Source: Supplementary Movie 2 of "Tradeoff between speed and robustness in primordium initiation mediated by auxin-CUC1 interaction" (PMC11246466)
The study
The authors use live confocal imaging of young Arabidopsis flower buds, cultured on dissected inflorescences, to study how sepals (the outermost floral organs) are initiated from the floral meristem. They compare wild type (WT) with the drmy1 mutant, known from earlier work to vary in sepal number, size and position. CUC1 is a transcription factor that specifies organ boundaries.

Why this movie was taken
It follows where CUC1 protein accumulates in developing buds. All buds carry pCUC1::CUC1-GFP, a fusion protein driven by the CUC1 promoter. There are three columns: one WT bud (left) and two drmy1 buds (bud 1 middle, bud 2 right). Top row: GFP alone (yellow). Bottom row: GFP merged with chlorophyll signal (magenta), which shows flower morphology. The bud of interest is the one near the centre of each panel; parts of other tissue are also in view. Time points are 6 h apart; no clock is printed. Scale bar 25 µm.

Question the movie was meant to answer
Where is CUC1 protein in the bud, how does its distribution change as the bud develops, and does this differ between WT and drmy1?

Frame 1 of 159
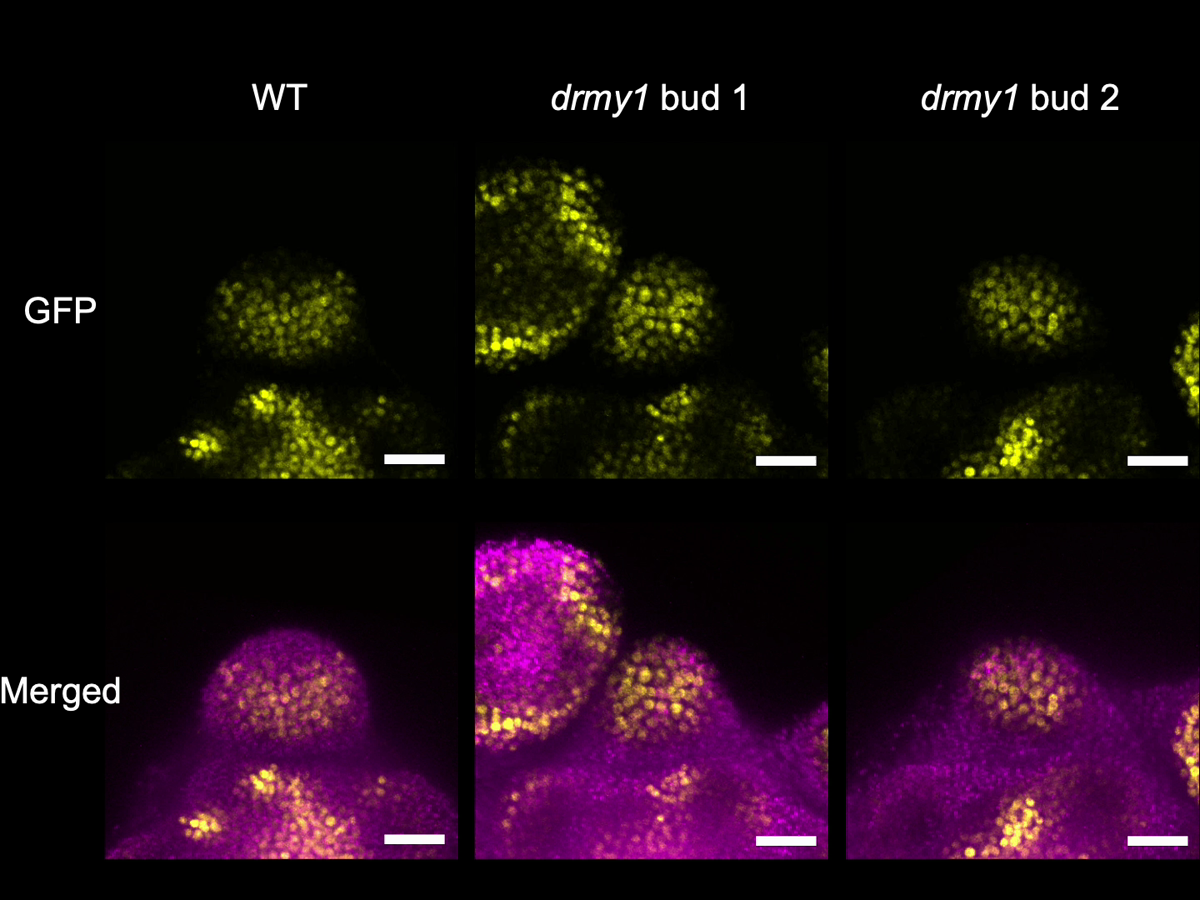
Each bud is a young floral meristem, a dome of dividing cells that will normally produce four sepals at its periphery in Arabidopsis. Auxin and cytokinin signalling help position these primordia. Between and inside them, boundary cells express CUC1, a NAC transcription factor that, with its close relative CUC2, restrains growth so that neighbouring organs stay separate; microRNA164 limits CUC1 transcripts. Because the GFP is fused to CUC1 itself, its signal reports protein, the balance of synthesis and turnover. The experiment asks whether that protein resolves into an orderly boundary pattern in WT, and whether losing DRMY1 disturbs it as sepal number and position become variable.

All three buds are now smooth domes without visible sepal primordia, and CUC1 fills nuclei across much of each one rather than marking sharp boundaries. WT already has weaker CUC1 toward the dome's upper edge, while the drmy1 buds show no clear ring; the mutant buds look smaller, so they may be slightly younger. The larger bud beside drmy1 bud 1 concentrates CUC1 in an uneven peripheral band around a weaker centre, suggesting the pattern that may emerge later. CUC1-rich patches in the tissue below probably mark boundaries between the inflorescence meristem and younger floral primordia.

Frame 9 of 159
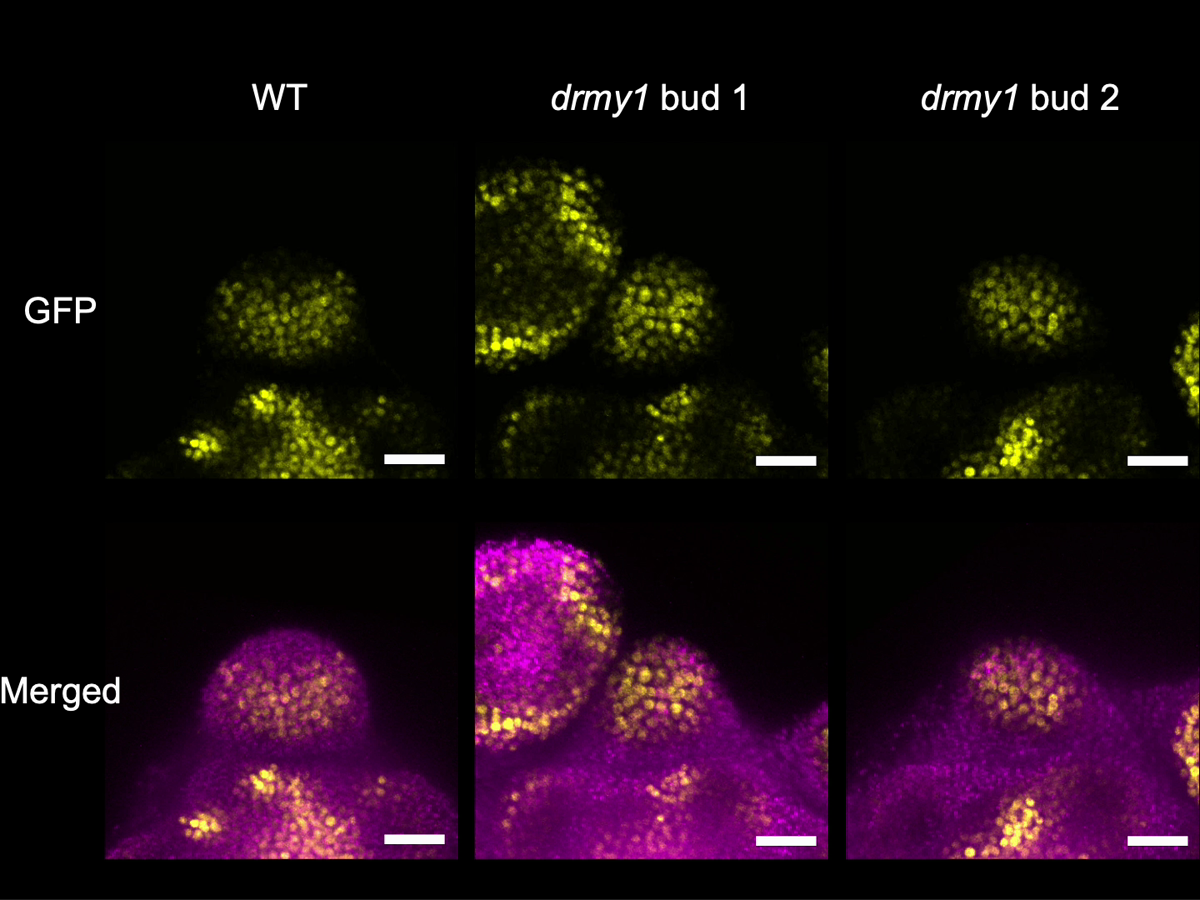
The buds have not changed: individual CUC1-positive nuclei keep the same positions and relative brightness in all three. With samples 6 h apart, this is almost certainly the same time point still being displayed, so the match says nothing about how stable CUC1 protein is or how fast the cells divide. The starting state therefore stands, with CUC1 spread through many nuclei of each smooth dome, weaker toward the upper edge in WT, and no sepal boundaries resolved in either genotype.

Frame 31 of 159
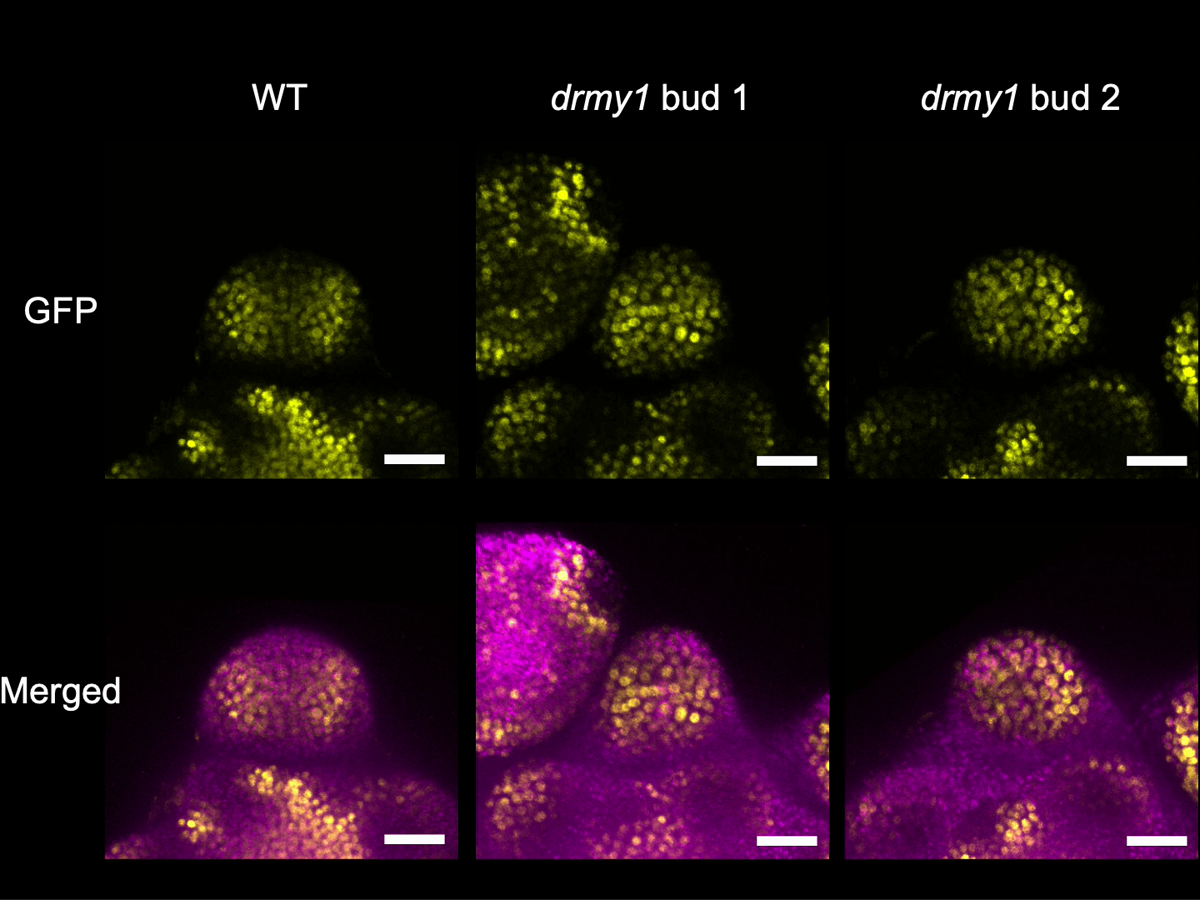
CUC1 is starting to become patterned in the WT bud, but not yet in drmy1. Over what is probably a single 6 h step, the drmy1 buds have grown while the WT dome has barely widened. In WT, CUC1 has dropped by about a third along a central strip while the cells on either side have gained some, producing two lateral fields of positive nuclei with the weak outer edge still above them. Because nuclei remain visible in the strip, protein has fallen in these cells, presumably because synthesis no longer keeps up with turnover; lower transcription and miR164 are both candidates. The gain at the flanks argues against general dimming. The strip may mark the inner-outer axis along which sepals will form, though no bulge is visible.

Both drmy1 buds keep CUC1 across most of the dome, with a few brighter nuclei scattered toward one flank. Bud 2 has more positive nuclei, so it is still gaining CUC1-expressing cells. This could be slower patterning or simply a younger stage. Below bud 1, a younger primordium has filled with CUC1, suggesting that broad expression precedes refinement.

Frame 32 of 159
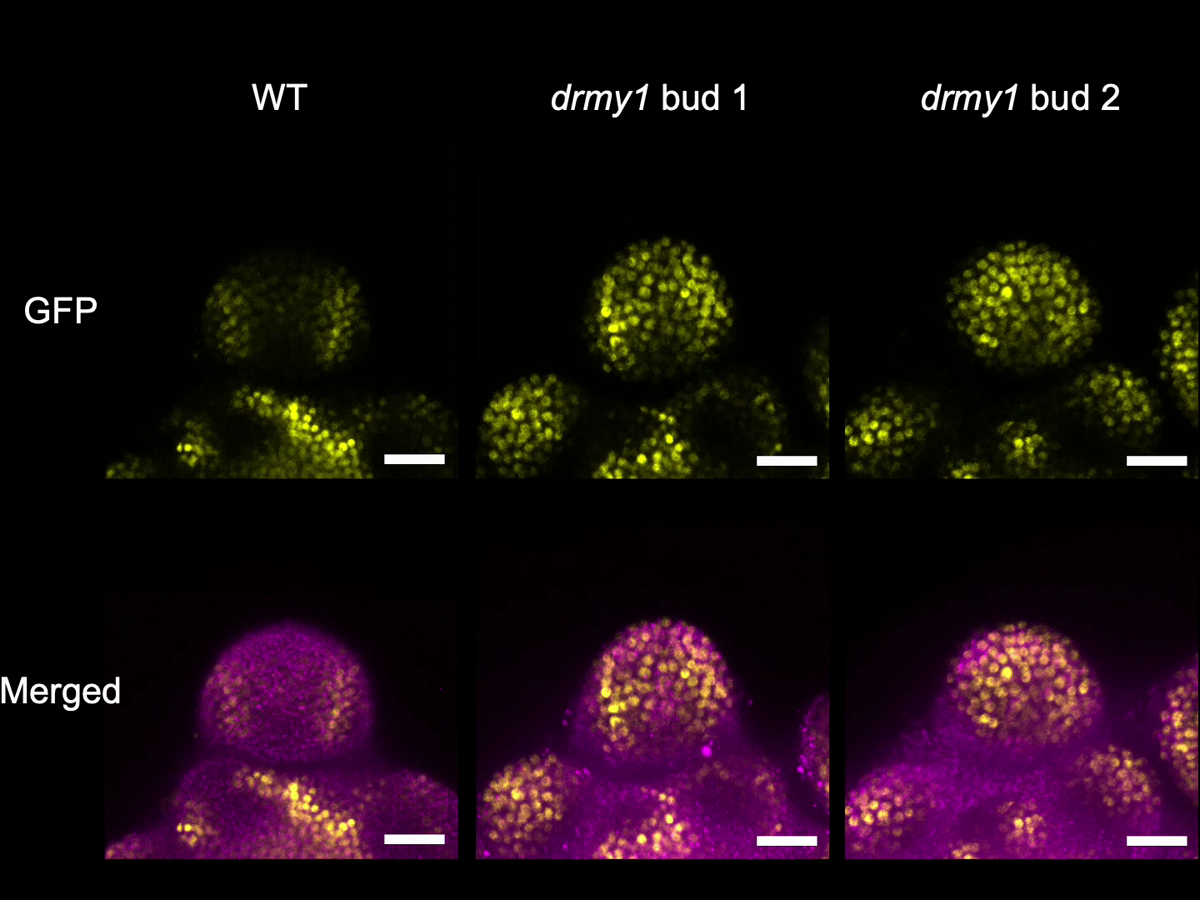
CUC1 is being cleared from the middle of the WT bud, while both drmy1 buds stay broadly positive. Over one displayed step, probably 6 h, the central WT strip has widened into a zone with very little CUC1, leaving two lateral fields that are themselves dimmer. The protein must therefore turn over within hours; growth could dilute it, but the dome has barely enlarged, so reduced synthesis plus degradation is more likely. The lateral fields may be the first boundary regions, though no sepal bulges yet.

The drmy1 buds have grown to nearly WT width without a comparable clearing, which weakens, but does not exclude, the idea that they are simply younger. In bud 1, CUC1 has dipped only slightly in the lower middle, and its brightest nuclei now lie on the opposite flank. That suggests an unsettled pattern, although the older neighbour has gone, probably dissected away, and the bud may have tilted. Younger primordia below both mutant buds are filling with CUC1, supporting broad expression first.

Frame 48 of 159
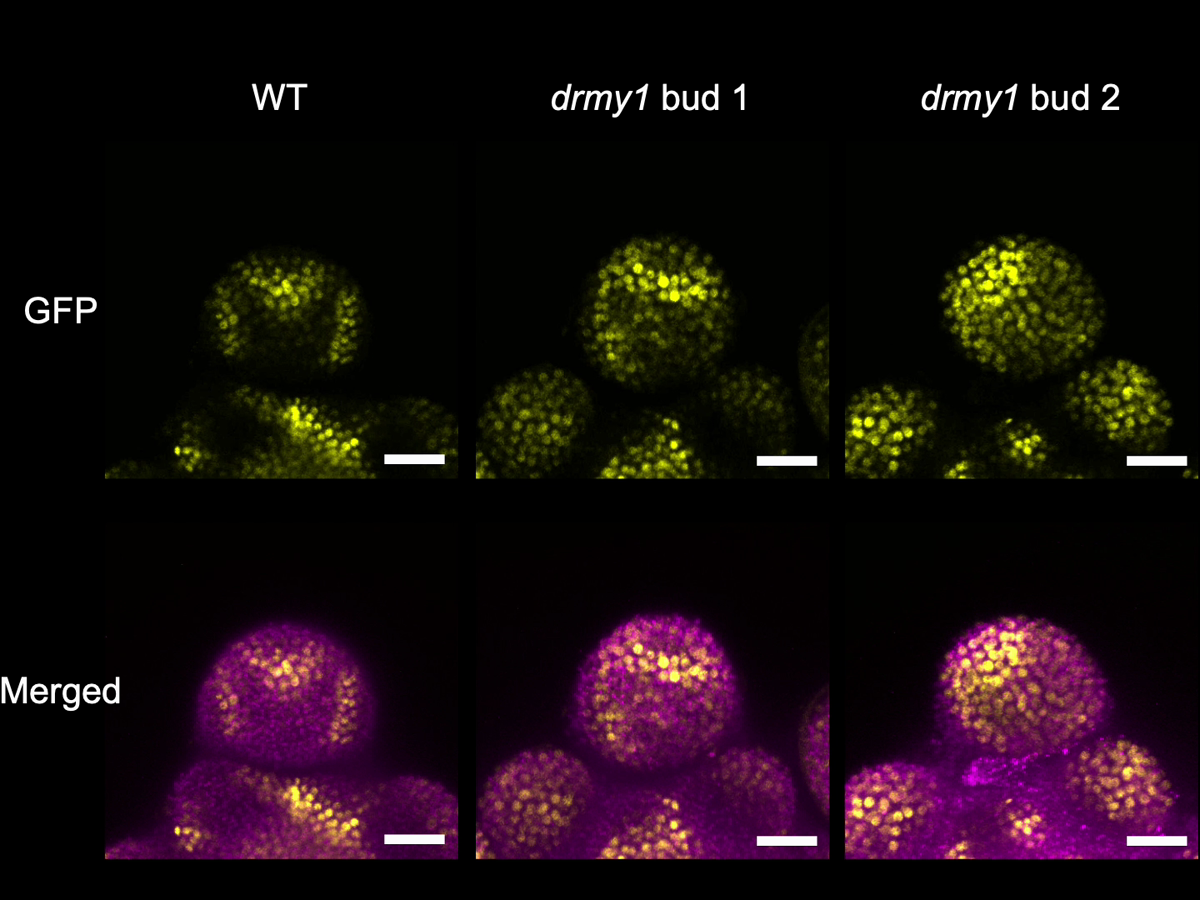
CUC1 is now being switched on in new places, not just cleared. In the WT bud, cells on the outer side, away from the inflorescence meristem, have gained strong nuclear CUC1 where it was faint one displayed step ago. Together with the lateral fields, now tighter along the flanks, they form an arch around a CUC1-poor centre. So rapid a rise implies new synthesis, and the arch probably prefigures the boundary between the outer sepal and the floral centre. This corrects my idea that a continuous cleared strip marks the inner-outer axis.

Both drmy1 buds also concentrate CUC1 on the outer side, but over persistent background. Bud 1 has a bright, uneven transverse band with a dimmer area below it, while its former bright flank has faded. Bud 2 has a broad patch biased to one flank. The mutants therefore can begin patterning, but resolve it less cleanly. Tilt could contribute to the shifts, and no bud shows a clear sepal bulge.

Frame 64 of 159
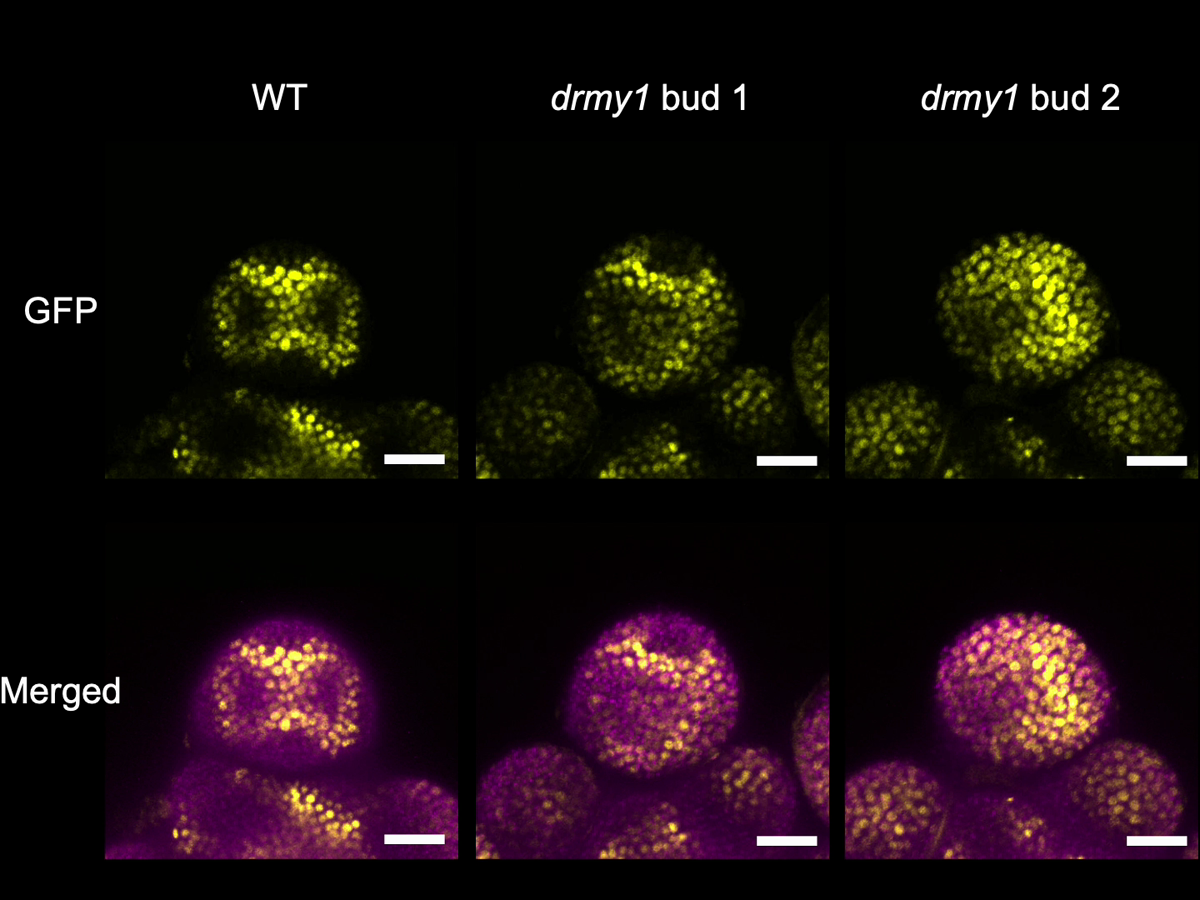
CUC1 in the WT bud has resolved into a near-symmetrical framework. The transverse band on the outer side has strengthened, the flanks stay positive, and a bridge of CUC1-rich nuclei now crosses the formerly poor centre to a band on the inner side. CUC1 remains low at the outer and inner margins and in two lateral pockets. The margins probably prefigure outer and inner sepal territories; the pockets might mark lateral ones, but no bulge confirms this. The CUC1-poor centre I described was therefore transient, and regaining protein within about 6 h again points to fresh synthesis.

In drmy1 bud 1, outer cells have cleared CUC1 from an off-centre patch bordered by a bent positive band, a possible first sepal territory, while most of the dome stays diffusely positive. In bud 2, CUC1 enrichment has switched to the opposite flank. Rotation could contribute, but local gain and loss of protein would fit an unstable prepattern. Both mutants are now as large as WT, so small size alone does not explain their disorder.

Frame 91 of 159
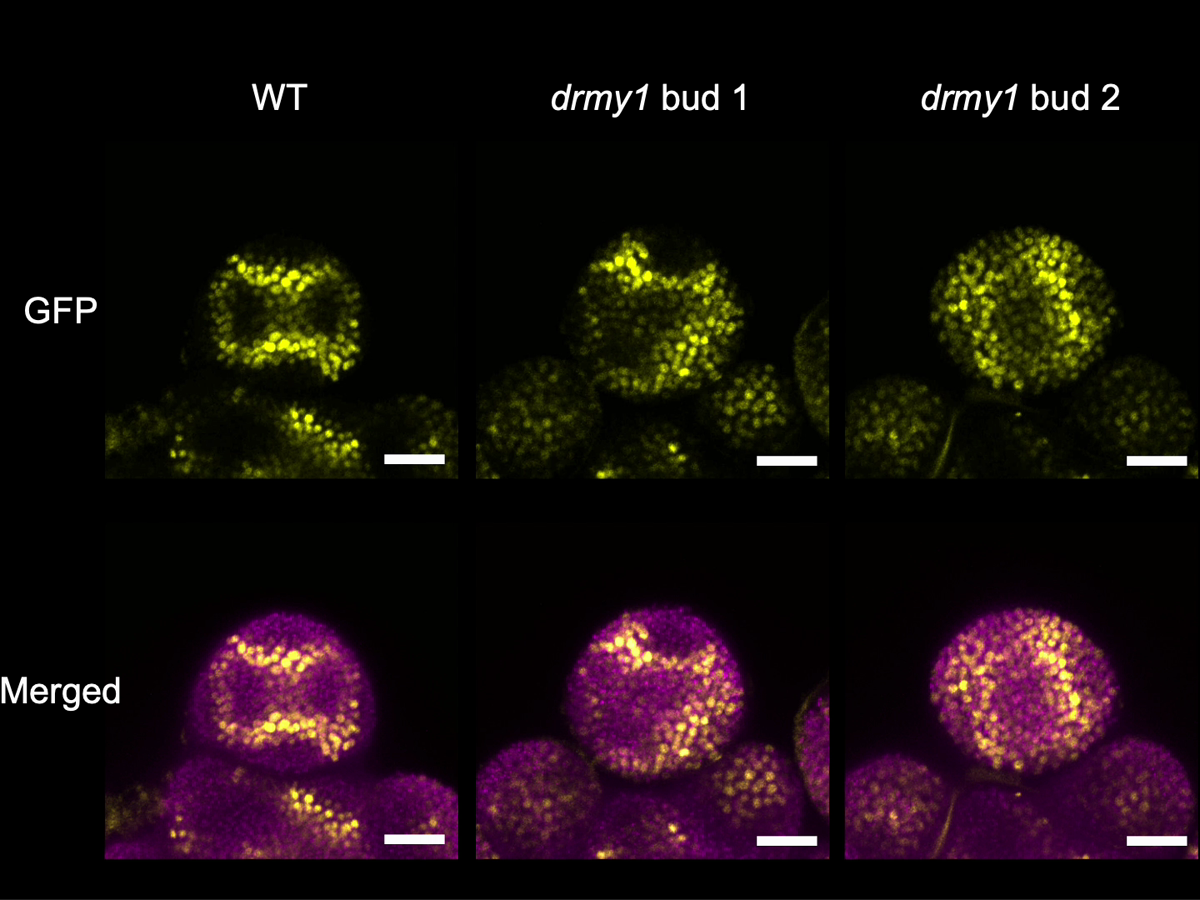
In WT, CUC1 is consolidating into boundaries. The bridge across the floral centre has faded by over a third in one displayed step, while the inner band has roughly caught up with the outer one, which stays strong and narrows. Weaker flanks join the two into a nearly closed frame. The CUC1-free margins outside the bands now look more like outer and inner sepal territories. The lateral pockets are still darker than the dimming bridge, but both lie inside the flanks, within the floral centre, so my suggestion that the pockets are lateral sepal sites looks unlikely; those sites may instead emerge outside the flanks later.

In drmy1 bud 1, the off-centre outer patch has cleared further and a bright cluster edges it on one side. The centre has lost CUC1 and one flank remains weak, while the other flank has gained more over a broad area, so its boundaries are forming lopsidedly.

Bud 2 has finally cleared its centre, and the flank that was weak a step earlier has regained CUC1, so its one-sided enrichment has become a broad, uneven ring, brightest on both flanks. WT first showed two positive flanks around a poor centre about 18 h earlier, so delay probably contributes to its difference; sepal initiation is known to be late and variable in drmy1 (PMC12338598). Its neighbours dimmed too, so some loss may be optical, but the flank's gain points to local redistribution of CUC1 expression. No sepal bulge is clear.

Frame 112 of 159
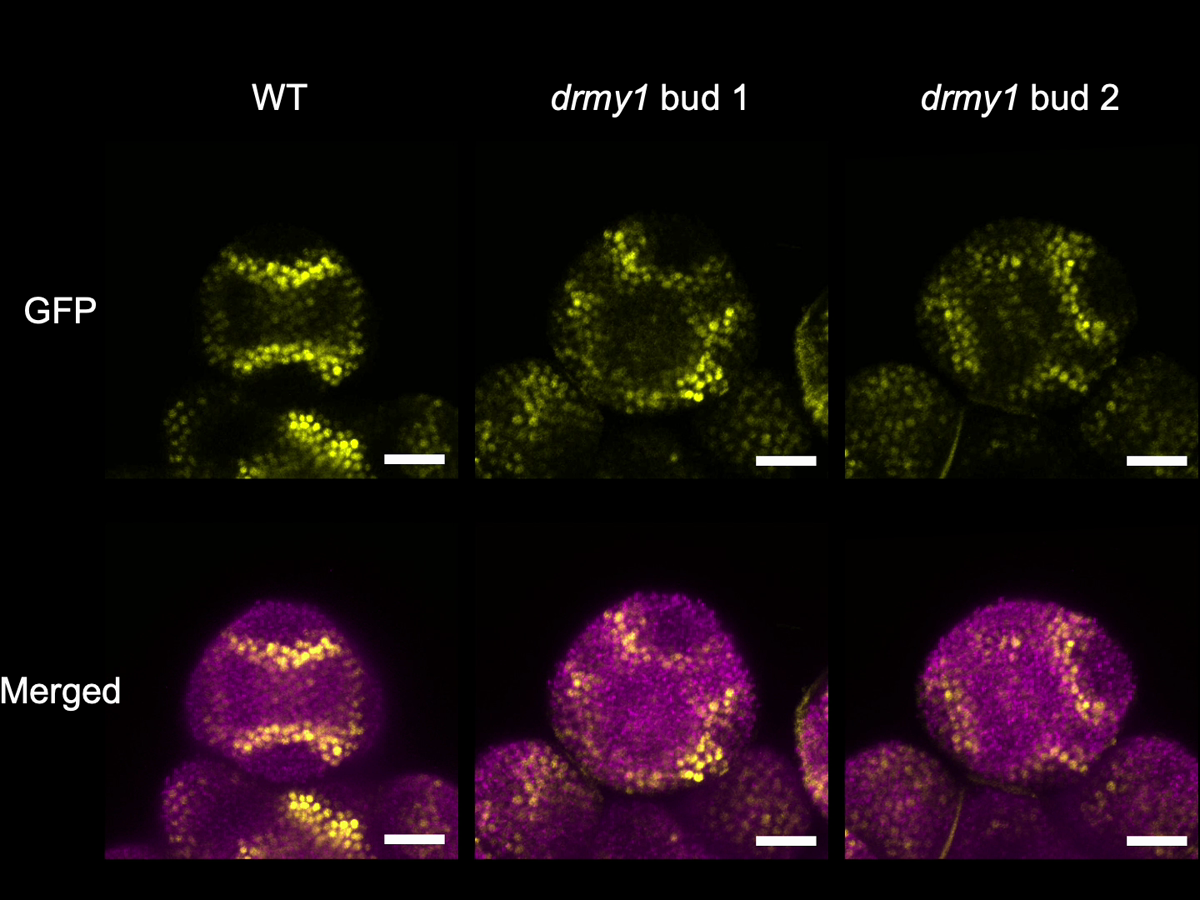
All three buds are confining CUC1 to narrower boundary domains, but only WT places them symmetrically. Over probably two 6 h steps, WT keeps its opposed outer and inner bands while the flanks and centre fade. The CUC1-poor outer margin has enlarged, consistent with an outer sepal territory growing beyond its boundary.

In drmy1 bud 1, the centre clears and the broad positive flank narrows, while the opposite flank, weak until now, regains CUC1 in the first step. Renewed accumulation as well as loss therefore makes its uneven ring, with a bright cluster at one inner corner and another still edging the off-centre outer patch. In bud 2, one flank strengthens at first while the other begins to narrow. The second then sharpens into a band with a CUC1-poor patch outside it, while the first falls to about a third of its level and thins. This possible first sepal territory lies laterally, so delay alone cannot explain the mutant pattern unless the bud has rotated.

The mutants can therefore clear CUC1 and form local boundaries. What they seem to lack is consistent placement, perhaps because the upstream auxin and cytokinin cues are irregular, which this reporter cannot show.

